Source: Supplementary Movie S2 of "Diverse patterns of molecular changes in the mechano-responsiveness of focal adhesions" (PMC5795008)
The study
The authors film four focal adhesion proteins at once in living rat embryonic fibroblasts (REF52) while contractility is lowered and restored, and compare single focal adhesions. The cells express TDmKate2-zyxin, mCitrine-FAK, TDmTFP-vinculin and TDmTagBFP-paxillin.

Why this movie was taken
It is one of five compositional imaging movies (S1-S5), apparently one cell each. It is a computed map, not raw fluorescence: focal adhesion pixels are grouped by the relative levels of the four proteins into seven compositional signatures, one colour each. Colour therefore means protein proportions, not brightness; which colour is which signature is not stated in the text. Pixels below threshold are black. The ROCK inhibitor Y-27632 (100 µM) is added and washed out, twice; the label at top right gives the current phase. Confocal, single panel, 77 frames, one every 2 min, clock 00:00 to 02:32 (h:min). Scale bar probably 10 µm, as in the paper's figures.

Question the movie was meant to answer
Do the number, position and composition of focal adhesions change when ROCK is inhibited and released, and does this differ between focal adhesions or between the two cycles?

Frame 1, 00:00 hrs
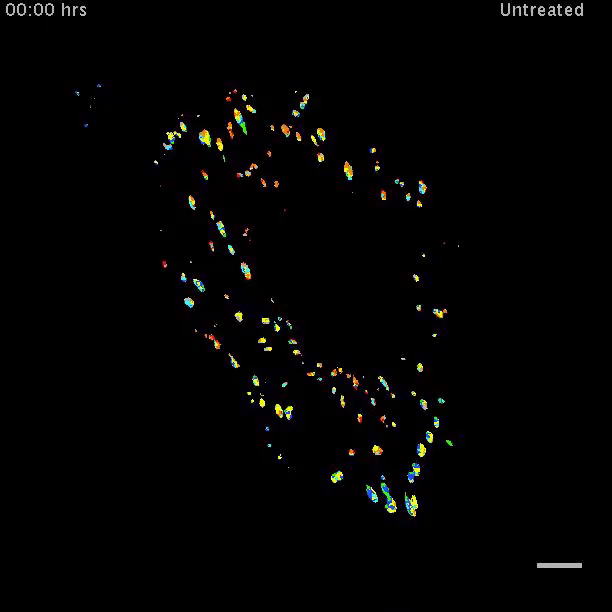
This REF52 fibroblast is holding onto its substrate through focal adhesions, where integrins connect the matrix to contractile actin bundles. Paxillin and FAK are scaffolding and signalling components close to the integrins, vinculin strengthens the link from talin to actin, and zyxin sits nearer the actin end. In other work, ROCK sustains myosin II activity by phosphorylating its light chain and restraining the phosphatase that reverses this. The resulting tension helps adhesions grow and retain force-sensitive components, zyxin and vinculin among them. Y-27632 will test which adhesions, and which protein mixtures, depend on that pull, and whether washout rebuilds the same ones.

The cell is untreated and well anchored. Roughly a hundred separate adhesions ring its margin, with further rows set inward and a large adhesion-free centre. Many are elongated, the largest about 3–6 µm long if the bar is 10 µm, as expected of mature adhesions under tension, though actin and force are not imaged. Composition already varies: many plaques contain several signatures, some differing between their outer and inner ends, and the large adhesions at the cell's two opposite ends favour different mixes. Proteins are therefore not present in one fixed ratio. The few isolated specks beyond the margin probably belong to a neighbour.

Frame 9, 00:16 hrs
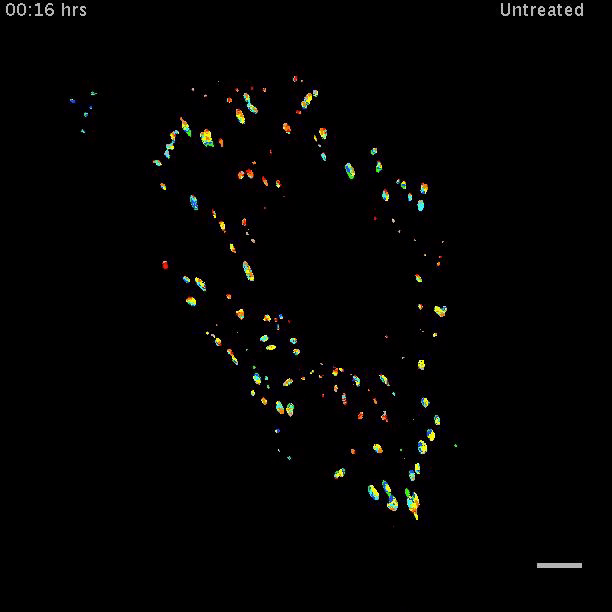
The untreated cell keeps its anchorage in place while exchanging the proteins inside it. Most large adhesions hold their position for 16 min, so the cell neither retracts nor travels appreciably, yet their protein proportions drift. A large plaque on the margin flanking the adhesion-free centre moves stepwise from one set of signatures to another, while one on the opposite flank shifts in roughly the reverse direction. Such local, opposing changes argue against uniform bleaching or gain drift, and probably reflect each adhesion's own balance of binding and release; in other work these proteins exchange within seconds to minutes.

Smaller adhesions turn over more. Several shrink or vanish, and one elongated plaque loses its inward tail, while scattered specks near the margin consolidate into a larger plaque. New specks, many sharing one signature, appear along the broad end's outer edge, probably nascent adhesions under a modest protrusion. Composition changes under Y-27632 must therefore exceed this untreated drift.

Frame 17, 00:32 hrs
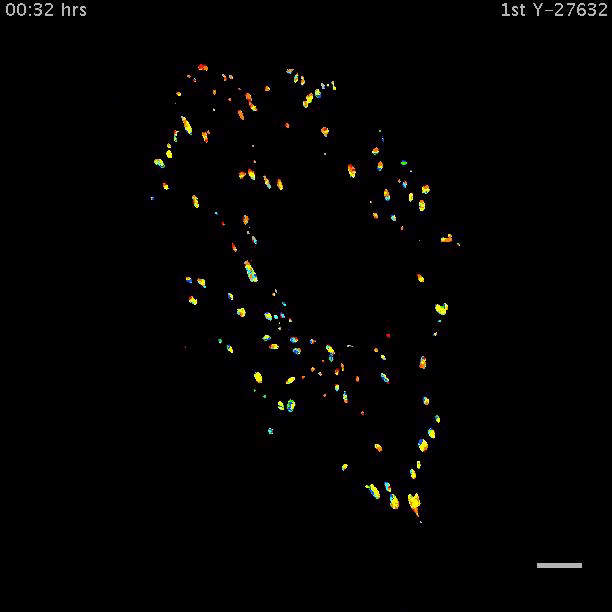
ROCK inhibition is now remodelling the cell's adhesions, changing their protein mix as it begins to shrink them. Until 00:28 the untreated drift continues; at 00:30, the first frame labelled with drug, many plaques share a shift. Along the flank opposite the large inner plaque and at the narrow end, mixed signatures give way to a few related ones, and inward fringes disappear; the narrow half has lost about a quarter of its adhesion area by 00:32. Falling myosin activity is probably releasing zyxin first: in HeLa cells this inhibitor clears zyxin with a time constant of 7–8 min, paxillin at about 16 min, and FAK and vinculin only at 25–28 min [PMC3767655]. The map itself cannot name the protein lost.

The response is uneven. Several broad-end plaques shrink sharply, whereas most narrow-end anchors persist, though smaller. The large plaque beside the adhesion-free centre does not join in: it had already drifted the opposite way by 00:28, and it keeps that mix and its size. This lag argues against a purely optical change on drug addition. Small adhesions also appear farther out along the broad end, probably because weaker contraction permits protrusion. That extension, and a new bar-shaped adhesion on the flank, began before the drug, so neither can be credited to it alone.

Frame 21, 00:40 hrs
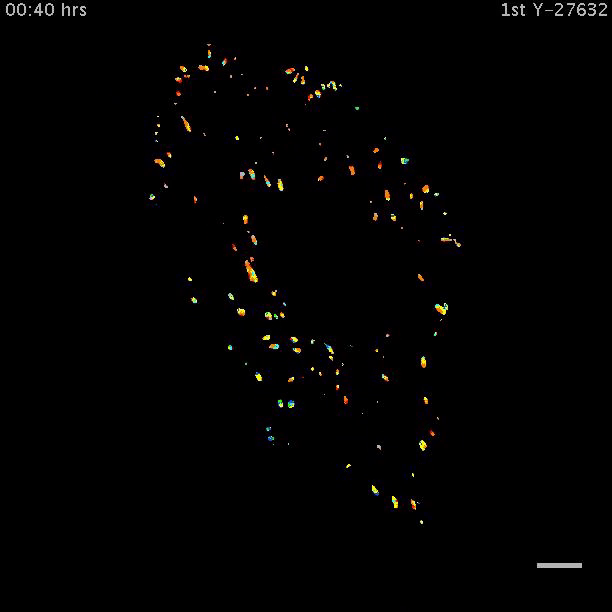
With ROCK still blocked, the cell is now dismantling adhesions as well as changing their mix, and total adhesion area falls by about a third in these 8 min. Plaques shrink in place, frame by frame, rather than sliding, so their proteins are probably leaving faster than they rebind as myosin tension falls. The heaviest loss is in the narrow half, whose adhesion area more than halves between 00:32 and 00:40; its end anchors shrink to about a third, yet the tip barely moves, as expected if retraction is weak too. Several adhesions behind the broad end's edge fade to specks or disappear, and some flank plaques vanish.

The edge behaves oppositely: new small adhesions form several micrometres beyond the old broad-end margin, and a few appear along the flank. This fits continued protrusion, with nascent adhesions needing less myosin pull than mature ones in other work.

The large inner plaque keeps its size and joins the shift common among survivors only at about 00:36–00:38, some 8 min later than the margin. Nearby inner plaques still diverge in composition, suggesting that local scaffold or residual tension matters as well as global contractility.

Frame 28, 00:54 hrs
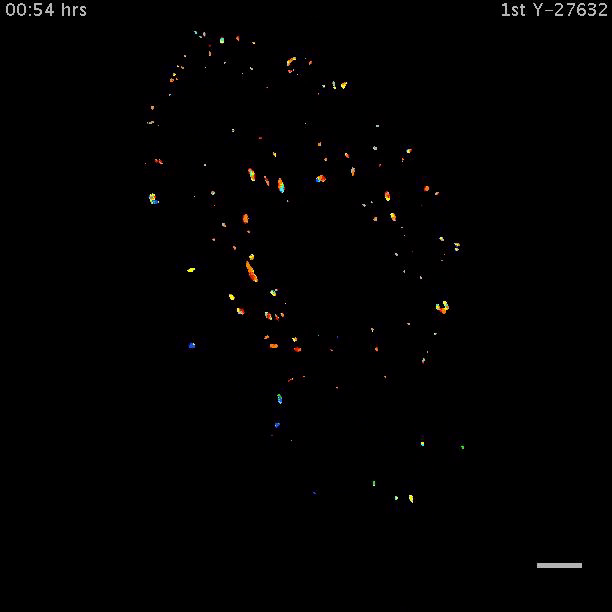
Prolonged ROCK inhibition now clears the remaining adhesions from the cell's narrow half, while those around the adhesion-free centre resist. Two thirds of the narrow half's adhesion area had already gone by 00:40; the rest keeps fading until about 00:48, then loss slows, and by 00:54 less than a tenth remains. The inner field empties, the flank rows shrink or disappear, and the narrow end's anchors become small remnants. The tip margin recedes only a few micrometres, mainly as its outermost specks vanish, so loss of plaques is not matched by rapid retraction.

The large inner plaque and several neighbours keep their place and much of their size, and one small inner adhesion even enlarges. Perhaps they retain residual tension or a more stable scaffold. This is no general rule: in HeLa cells central adhesions leave faster than peripheral ones under this drug [PMC3767655].

Survivors do not share one drug-induced composition, so the common shift noted earlier was regional. The large inner plaque settles into a narrower set of signatures, whereas the narrow-end remnants pass through a different set and keep changing.

Small adhesions advance another 3–5 µm at the broad end, and isolated ones appear well outside the flanks, probably under protrusions, though a neighbour is possible.

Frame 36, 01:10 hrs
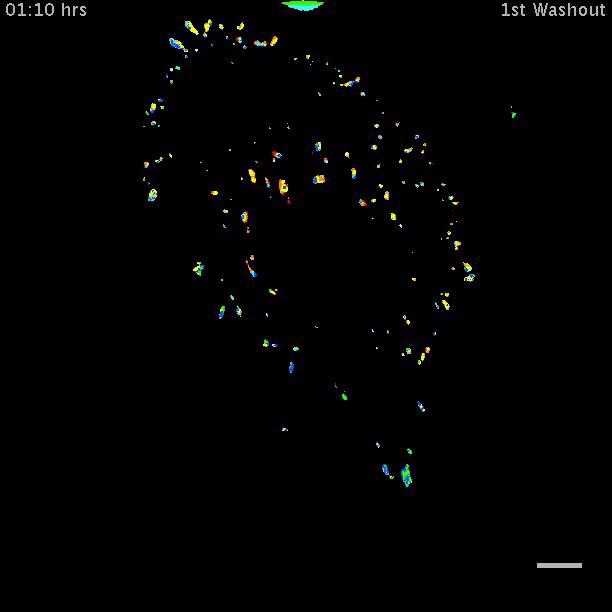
Washing out the inhibitor lets the cell rebuild its anchorage, mainly at the margin it reached under the drug rather than at its old sites. By 01:00, the first frame labelled washout, specks at the broad end are enlarging; a few at its corner already lengthen at 00:58, so regrowth there may begin slightly before the label. By 01:10 several are elongated plaques lying across the edge, and small adhesions line both flanks. Restored ROCK activity is probably reviving myosin pull, which matures nascent adhesions, although in other work myosin-driven actin flow and bundling matter more than tension itself [PMC3726642].

Unlike the in-place loss under the drug, some narrow-half adhesions now move. The tip plaque grows to about 5 µm while shifting a similar distance inward, and a flank plaque shifts comparably. This suggests tension pulling in weakly held regions, by sliding or by inward replacement.

The large inner plaque, which had begun shrinking slowly late in the drug phase, thins to a remnant, and several neighbours vanish, perhaps because load moves to the rim. Washout is therefore not simple reversal. Composition shifts widely, but the broad rim and narrow tip adopt different mixes, renewing the initial polarity.

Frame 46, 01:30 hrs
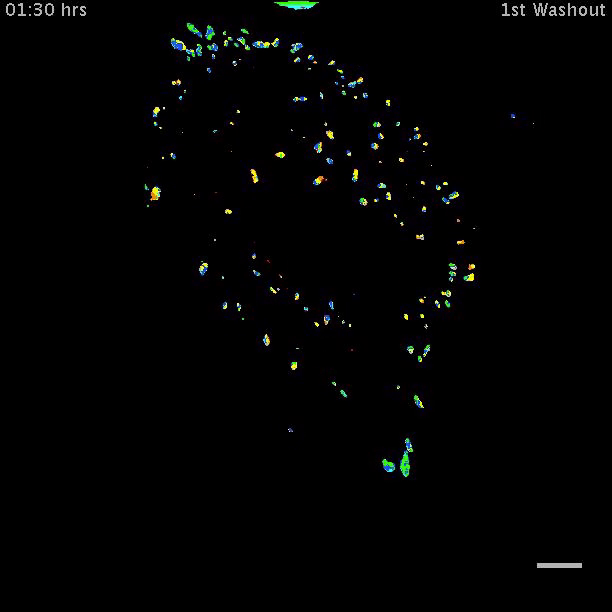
Rebuilding continues after washout, but the cell has stopped extending its broad end and is reinforcing that rim from behind. The outermost plaques stay in place while more adhesions form just inside them, and single ones appear deeper in, as expected when restored tension stabilises attachment; an object lying about 7 µm beyond the rim since 00:58, perhaps a neighbouring cell, might also hinder extension. From about 01:12 the rim's composition drifts toward the mix dominating the narrow tip, so the contrast between the two ends noted at 01:10 weakens. Several adhesions on the flank nearest the adhesion-free centre shift differently, so recovery remains local. Total adhesion area peaks at about 85% of the untreated level at 01:26 and slips by 01:30.

At the tip, neighbouring plaques enlarge and the main one shifts another 2 µm or so inward, probably under tension.

Around the adhesion-free centre, turnover is abrupt. One large plaque collapses between 01:14 and 01:16, just as a string of small adhesions appears along that border. Another plaque grows until 01:26, persists at 01:28, then vanishes by 01:30 together with several neighbours. Such joint one-frame changes make a local focus shift a real possibility. Both plaques become richer in the same signatures before disappearing, perhaps marking uneven protein loss, though some new adhesions carry them too.

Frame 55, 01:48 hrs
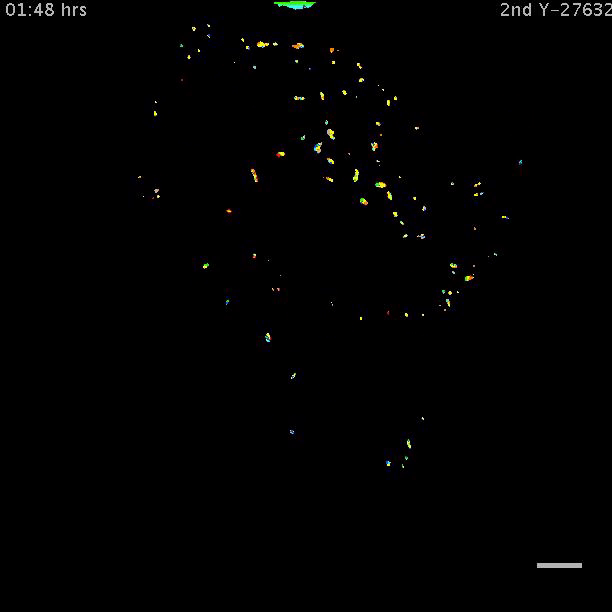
Second ROCK inhibition is undoing the recovery, and at about the same pace as the first. Within four minutes of the 01:32 label, many plaques share a compositional shift, before most disappear. Adhesions present just before the drug keep about half their area after 8 min and under a third after 16 min, as in the first cycle, so the rebuilt adhesions are not more fragile overall. By 01:40 the large tip plaques have shrunk sharply in place; by 01:48 the tip and one broad-end corner hold only specks. The cell's total adhesion area nevertheless falls faster than before, because fewer new adhesions offset the loss.

Plaques between the broad rim and adhesion-free centre again resist, keeping their places, and one enlarges, supporting a more stable scaffold or residual tension there. The border as a whole holds less well than in the first cycle. Near them, elongated plaques persist in signatures that one large flank plaque also adopts. That plaque began changing at about 01:22, before the drug, and dwindles to a speck by 01:48, so that mix does not by itself predict loss.

Protrusion probably shifts direction: new small adhesions form about 5–10 µm beyond the flank adjoining the broad end, while the broad end itself advances little.

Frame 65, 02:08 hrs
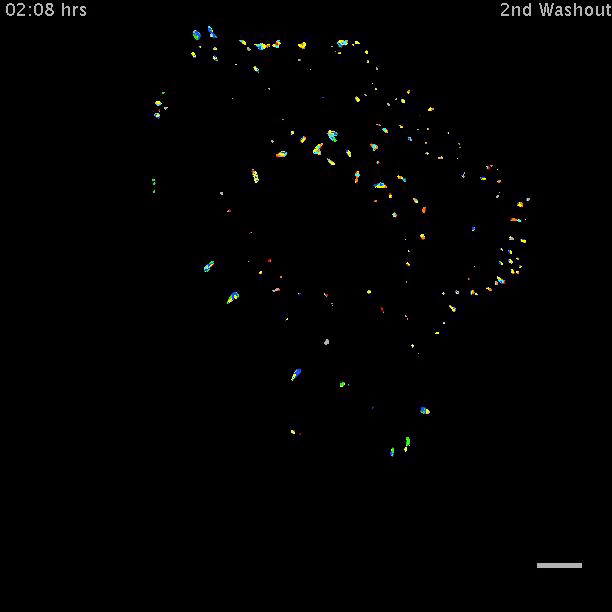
The cell finishes losing adhesions under the second inhibition, then rebuilds quickly after washout. Until 01:58 the row behind the broad rim largely disappears, while sturdier plaques beside the adhesion-free centre persist. By 02:02, at most four minutes into washout, many small adhesions form an arc along the flank that had been protruding, a few micrometres beyond its 01:48 margin. Returning myosin tension probably stabilises nascent adhesions under the protrusion, so the newly reached margin is again reinforced.

On the opposite flank, some remnants elongate in place, but two began enlarging or changing mix before the washout label, so washout cannot explain it all. These plaques, the broad-end corner and parts of the tip become rich in related signatures, whereas the new arc stays mixed. The tip margin recedes about 2–3 µm while the drug is still present, as its outermost remnants vanish; after washout the tip adhesions enlarge in place, so renewed pull has not yet drawn them in.

Inner plaques respond unevenly: several keep their place and change composition by 02:08, while one collapses between 02:02 and 02:04, recalling the abrupt losses of the first washout.

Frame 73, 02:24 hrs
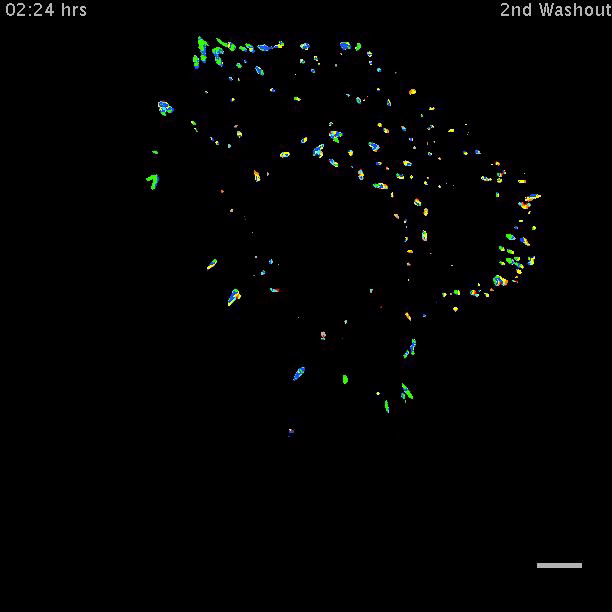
With ROCK activity presumably recovering, the cell is pulling in its narrow tip while strengthening its grip elsewhere. After 02:10 the tip withdraws: one plaque slides continuously inward by about 5–6 µm while elongating, and others farther out shrink away as new ones form nearer the cell body, so the outermost attachment recedes by about 9 µm. Contraction is probably dragging in the most weakly anchored region, through sliding and inward replacement together, while adhesions along the flank opposite the arc stay nearly put. The small adhesions where the new flank joins the tip vanish, consistent with withdrawal there.

At the broad-end corner, small adhesions grow into a cluster of elongated plaques, and more form behind the rim. The flank arc thickens and extends slightly outward.

Composition follows the same regional pattern. Signatures shared by corner and tip spread along the broad rim and, from about 02:14, into the arc's inner row, so the arc no longer stays uniformly mixed; its outer plaques remain different. This could mark maturation under load. Plaques beside the adhesion-free centre mostly keep their places while changing mix, so composition can be remodelled without site turnover.

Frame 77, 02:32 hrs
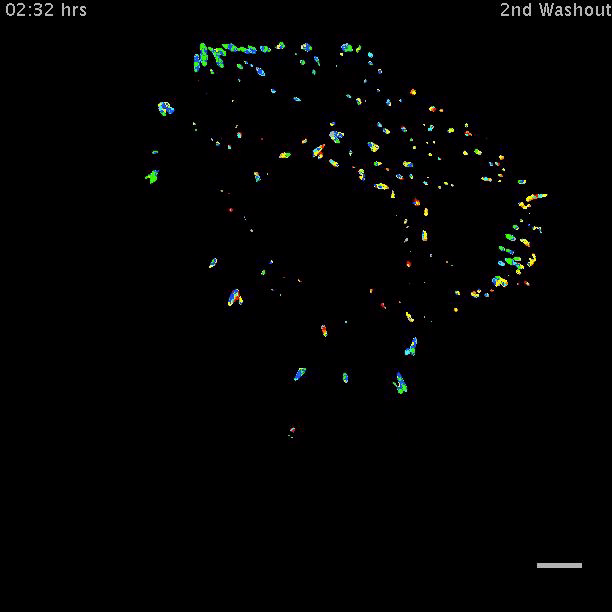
The cell is now consolidating its grip while the tip keeps drawing in, and total adhesion area rises by about another tenth. The main tip plaque moves about 2 µm inward in these 8 min, little slower than before, so withdrawal is not over; the outermost plaque shrinks away between 02:26 and 02:28, while the neighbour just behind gathers into a single thicker plaque, as if load were being concentrated there. Adhesions at the broad-end corner pack into nearly continuous rows, and their outer ends draw back about 1–1.5 µm, probably under tension.

The flank arc stays in place and its composition divides more clearly. Inner plaques keep the signatures shared with corner and tip, whereas several outer ones become dominated by another mix, and the outermost lengthens outward to about 4 µm. Adhesion growth therefore need not lead to the corner-and-tip mix, which weakens my suggestion that this mix marks maturation under load.

Plaques beside the adhesion-free centre again change proportions in place. The movie thus ends with anchorage rebuilt at a changed margin and no return to the original pattern, 32–34 min into this washout.

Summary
Focal adhesions couple matrix-bound integrins to contractile actin. ROCK sustains myosin II activity, which in other work helps adhesions mature through tension, actin flow and bundling. Untreated, this fibroblast keeps most large adhesions in place while their composition drifts and smaller ones turn over. Under the first Y-27632 treatment, composition shifts from 00:30 as plaques start to shrink in place; the narrow half loses two thirds of its adhesion area by 00:40. Small adhesions advance beyond the broad end, while several beside the adhesion-free centre resist and change mix later. After washout (about 01:00), adhesions enlarge mainly along this new margin and the tip moves inward. The second inhibition (from about 01:32) repeats the shift and loss at much the same pace, but new adhesions advance mainly on one flank. After the second washout (about 02:00), that flank and the broad-end corner gain adhesions while the tip is drawn in, mostly after 02:10. By 02:32 anchorage is rebuilt in a different pattern, probably through renewed myosin pull on newly protruded regions.

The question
Largely answered for this cell. Adhesion number falls from about 120 to 75, rises to about 150, falls to about 70 and ends near 140. Total area falls to about a third, recovers to 85%, falls to a quarter and recovers to 91%. Large adhesions recover less than small ones, so the rebuilt anchorage is more finely divided. Positions do not revert: recovery favours newly reached margins. Composition changes within about two to four minutes, before most loss, and reverses on washout; signatures that decline under the drug return and occupy more of the adhesions than before treatment. The four companion cells repeat the rapid shift and its reversal, but not consistently this overshoot. Adhesions clearly differ, since inner plaques outlast narrow-half ones and the final flank arc contains two mixes (02:32). The cycles do not differ in overall speed: in both, adhesions present beforehand keep about 55% of their area after 8 min and about 20% after 24 min, and the companion cells show no consistent acceleration. They differ by region: the second time the flank and central border lose adhesion faster and the broad end more slowly, fewer new adhesions form under the drug, and regrowth is elsewhere (01:10 versus 02:32). No vehicle control and unnamed signatures prevent identifying which protein changes; earlier work suggests zyxin leaves first and FAK and vinculin last [PMC3767655].

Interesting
1. Inner plaques that resist the drug sometimes collapse within one frame during washout (01:14–01:16, 01:28–01:30, 02:02–02:04). Returning tension might overload them or move load to the rim. Low confidence, since neighbours change in the same frame and focus could contribute. Traction-force imaging with focus lock and mock washouts would test this.

2. The cell's main advance moves from the broad end in cycle one to a flank in cycle two, and each new margin is then reinforced. Loss of contractility may let a new front arise, and washout may fix it in place. The switch is clear here, its cause uncertain: the broad end was already advancing before the drug, and in one companion cell the same lobe advances in both cycles. Repeated cycles in many cells, with actin and Rac reporters and untreated controls, would test it.

3. The withdrawing tip and the stationary broad-end corner share signatures, while outer arc adhesions that enlarge keep another mix (02:32). Composition may therefore reflect local load or adhesion age more than growth or movement. Moderate confidence in the pattern, low in the cause. Decoding the signatures, tracking adhesion age, and combining a vinculin tension sensor with local myosin inhibition would separate these.

